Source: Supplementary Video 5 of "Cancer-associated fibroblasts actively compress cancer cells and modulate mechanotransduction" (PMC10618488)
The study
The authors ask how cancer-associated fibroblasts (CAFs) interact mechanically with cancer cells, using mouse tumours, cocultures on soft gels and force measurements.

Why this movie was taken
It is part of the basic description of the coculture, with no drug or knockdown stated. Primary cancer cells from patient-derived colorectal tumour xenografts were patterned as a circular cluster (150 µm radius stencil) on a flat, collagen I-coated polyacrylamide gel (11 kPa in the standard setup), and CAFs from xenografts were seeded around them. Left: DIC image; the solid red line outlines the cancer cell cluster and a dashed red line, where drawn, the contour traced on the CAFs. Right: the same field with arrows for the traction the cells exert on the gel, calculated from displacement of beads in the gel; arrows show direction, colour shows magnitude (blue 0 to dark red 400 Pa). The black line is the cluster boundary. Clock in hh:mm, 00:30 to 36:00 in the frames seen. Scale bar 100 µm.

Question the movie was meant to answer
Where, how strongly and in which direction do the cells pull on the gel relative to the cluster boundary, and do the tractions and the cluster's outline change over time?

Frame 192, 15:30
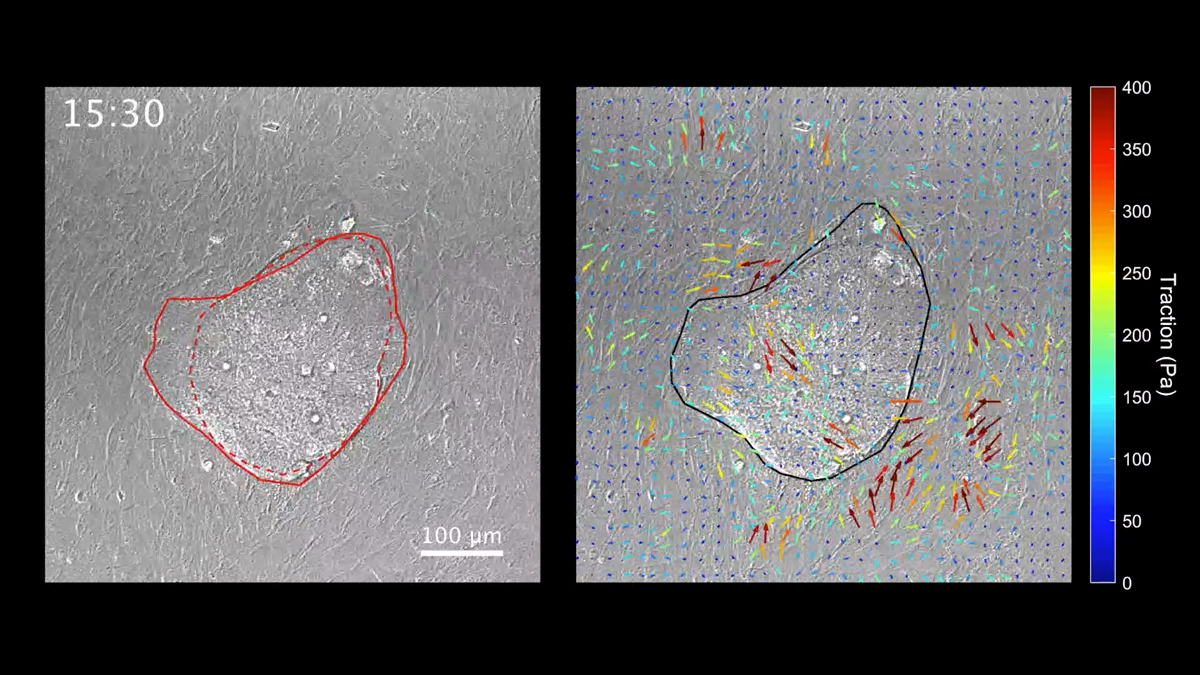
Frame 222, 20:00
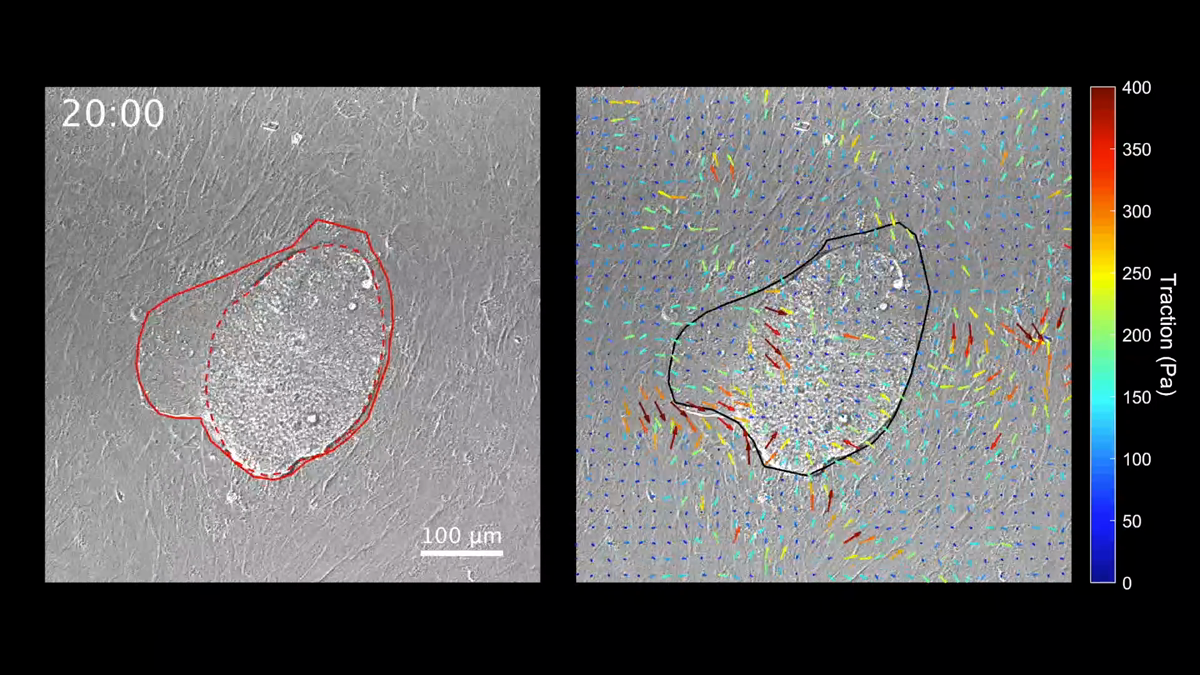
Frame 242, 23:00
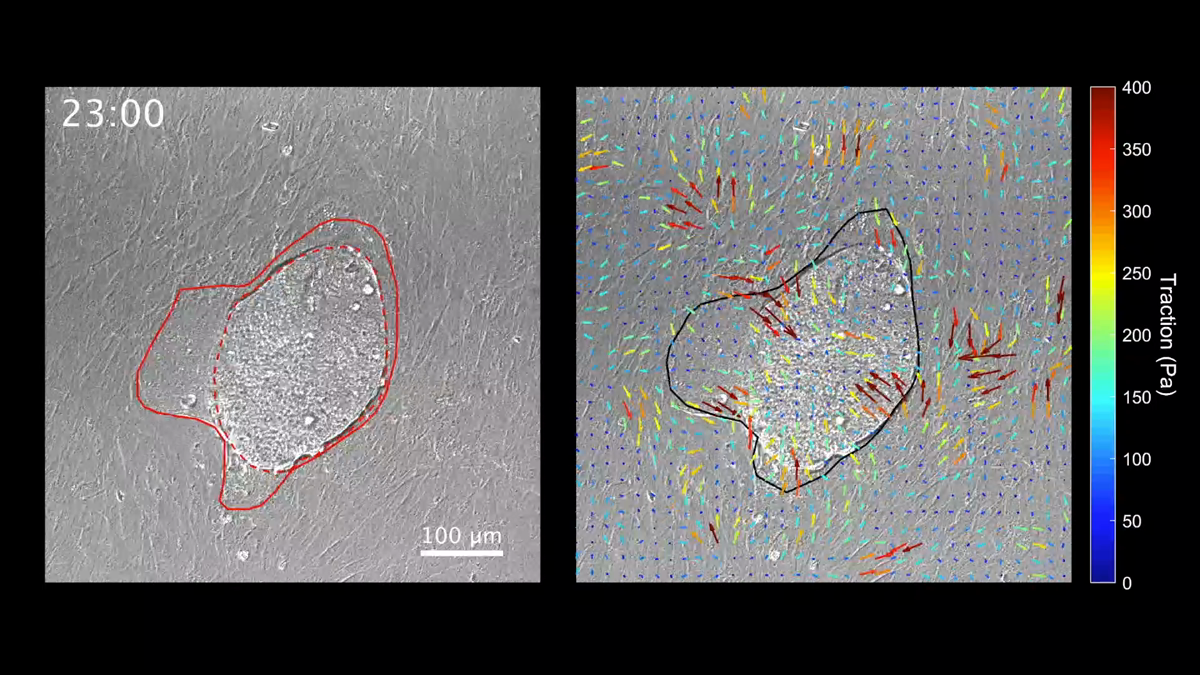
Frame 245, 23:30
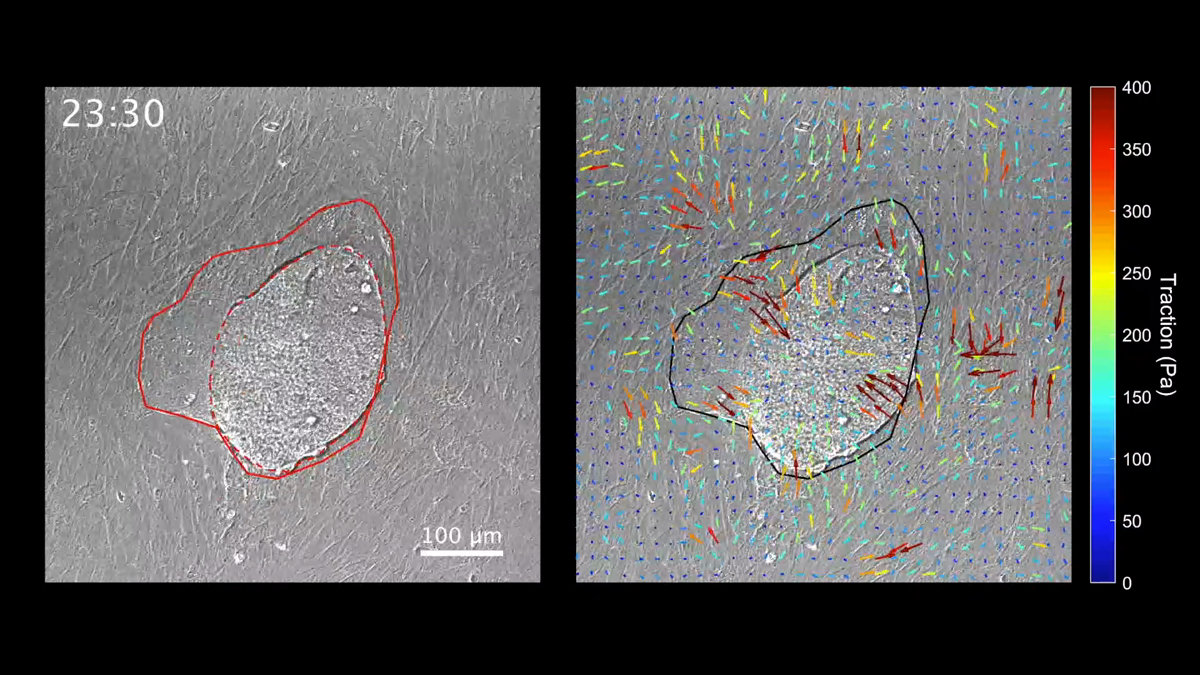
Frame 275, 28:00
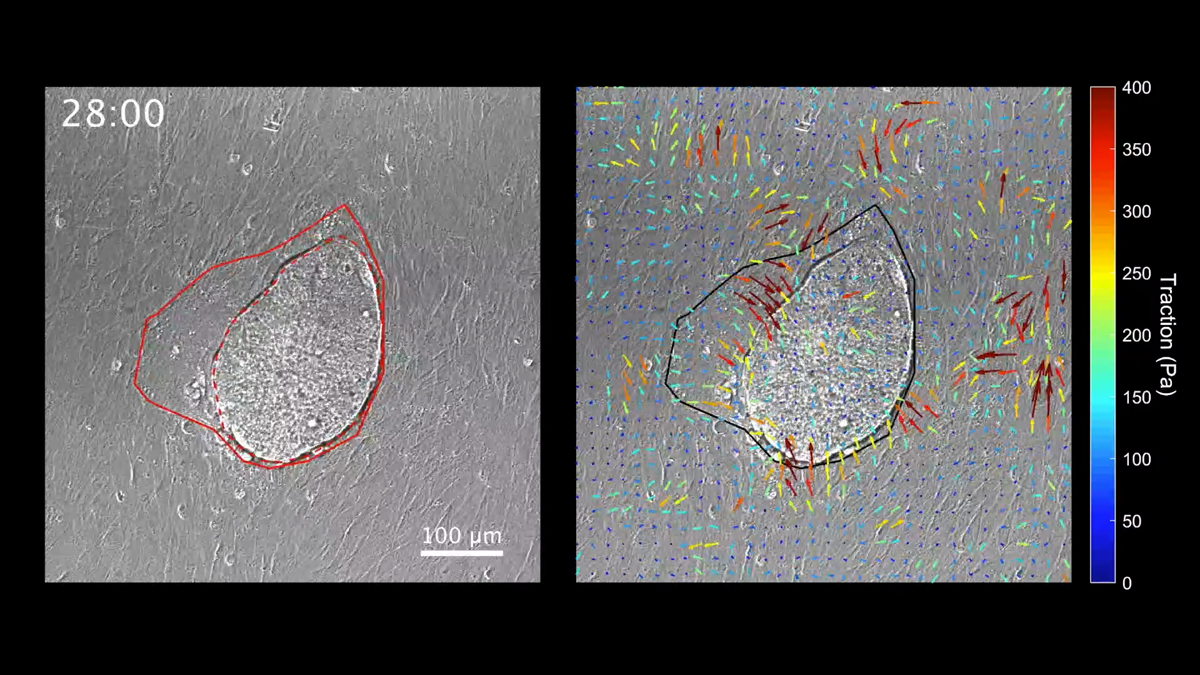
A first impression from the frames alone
An interior traction focus forms before the ring reaches it and stays almost fixed while the CAF contour closes onto it. Seen: from about 13:30-15:30 a 300-400 Pa patch lies well inside both the cancer outline and the CAF contour on the left (several tens of µm inside the contour). It shifts only modestly until 36:00. The left CAF contour moves inward over these hours and stops near it, and the later long-lived upper-left grip occupies nearly the same place. The summary notes that the focus persists, but not that it seems to predate the contour there and to mark where constriction halts. Inference: CAF processes or a leading CAF under the cancer cells may adhere first, and the visible ring may then be reeled toward that anchor. Alternatively, cancer cells at a future thick-thin boundary may pull before the CAFs arrive, so the boundary could be set partly by the cancer cells.

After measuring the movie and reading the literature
Inner pull precedes ring; anchoring role unproven
In one cluster a patch of strong inward pull appears beneath the cancer cells about 60 µm ahead of the closing fibroblast ring, but it wanders and fades, the ring stops roughly 25 µm short of it, and whether it helps to set that stopping place is unproven.

What could not be tested comes first: no cell label, bead data or adhesion marker is available for this movie, so which cell pulls, and whether the patch anchors the ring, cannot be decided here. The one statistical test of a spatial link was borderline (rotation p=0.056, 44 non-independent tails, one cluster).

What is seen is simple. As fibroblasts close over the cancer cell cluster, strong inward traction appears beneath the cancer cells ahead of the fibroblast contour. The interior window is nearly empty before 12 h, then holds at least one tail at or above 280 Pa in 19 of 20 time points from 13:30 to 23:00 and at least three in 14 of 20. At 13:30-16:00 it lies 54-63 µm inside the contour in 6 of 6 time points, and DIC shows no fibroblast edge there.

Three parts of the first reader's account need narrowing. The patch is not fixed: it wanders 40-50 µm along the boundary and drops out at 18:00. It may or may not be the later grip, whose centre is 60-75 µm away: in 8 time points with both, they are separate in 3 and joined in 5, so I withdraw my earlier claim that they are distinct. The ring does stop in its neighbourhood, a median 24 µm outside the early tails, little more than one grid step, but only 32% of those tails end within 20 µm.

The second cluster, the Video 11 control, is mixed. A first interior focus ended 54-75 µm from the final contour; a later one, nearer the edge, about 24 µm. Videos 2 and 6 are not informative.

The general phenomenon is in the source paper. Its kymograph and 49-cluster mean have inward traction inside the boundary, its schematic draws it ahead of the fibroblast edge, and 25 clusters on 11 kPa and 25 on 2 kPa agree. The theory note overlays the ring radius and attributes stalling to bud compression; the text attributes the pull beneath cancer cells to fibroblast shear. Closure of epithelial gaps shows the same reversal of force at the edge, without an interior focus (PMC4309897).

My reading, inferred at about 65%, is a local fluctuation of that known interior traction. A hidden fibroblast anchor, or cancer cells pulling at a future thick-thin edge, remains possible; basal two-colour adhesion imaging or ablation at the patch would decide. What is left as new is one tracked focus in one cluster.

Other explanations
(a) A hidden CAF or CAF process anchors first and the ring is reeled in (about 10%). For: patch precedes the contour; contour ends a median 24 µm away, little over one grid step. Against: no CAF edge in DIC (a basal process could be missed); patch fades while the ring stays; first Video 11 focus is far from the final ring. Untested: basal two-colour imaging, local ablation.
(b) Cancer cells at a future thick-thin edge pull first and help to set the boundary (about 12%). For: diffuse smooth-to-granular DIC change near the patch from about 14:30 (by eye); same borderline proximity. Against: final boundary lies outside the patch at that level. Automated texture edge was unusable.
(c) The hand-drawn contour lags the real front by about 60 µm (about 8%). For: tracing is by eye. Against: no front seen ahead of it in DIC.
(d) Traction noise or display artefact (about 5%). Against: hot in 19 of 20 time points; same window nearly empty earlier; tails, not heads, were used. Raw bead data are not available.

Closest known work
PMC10618488 (opened; checks and figures): same movie and the same interior inward traction, as circumferential averages with a CAF-shear explanation; left over is only the tracking of one local focus and its stand-off from the final ring. PMC4309897 (opened at passages): closure of epithelial gaps over a non-adherent area; edge forces first point away from the gap, then into it; same sign reversal, but one cell type and no focus ahead of the edge. PMC4799373 (abstract only): fibroblast closure of tissue gaps with traction microscopy; no interior focus stated in the abstract. Searches 25-27, 31, 32 and 35 returned nothing on an interior focus predicting a fibroblast ring's stopping place.

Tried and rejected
First ring extraction mixed solid and dashed lines (its proximity figures, 37% versus 31%, are superseded). A filter error stopped a check. DIC texture edge was unstable. A DIC texture kymograph hinted at a granular edge near x=240 px before the contour, left as a lead. My first conclusion that the interior patch and the late grip are two separate patches was withdrawn: separate in only 3 of 8 shared time points. My first by-eye distance of about 75 µm in Video 11 was replaced by measured 54-75 µm, with a second focus at about 24 µm (distance to the nearest solid or dashed line, hot-pixel window cut by hand).

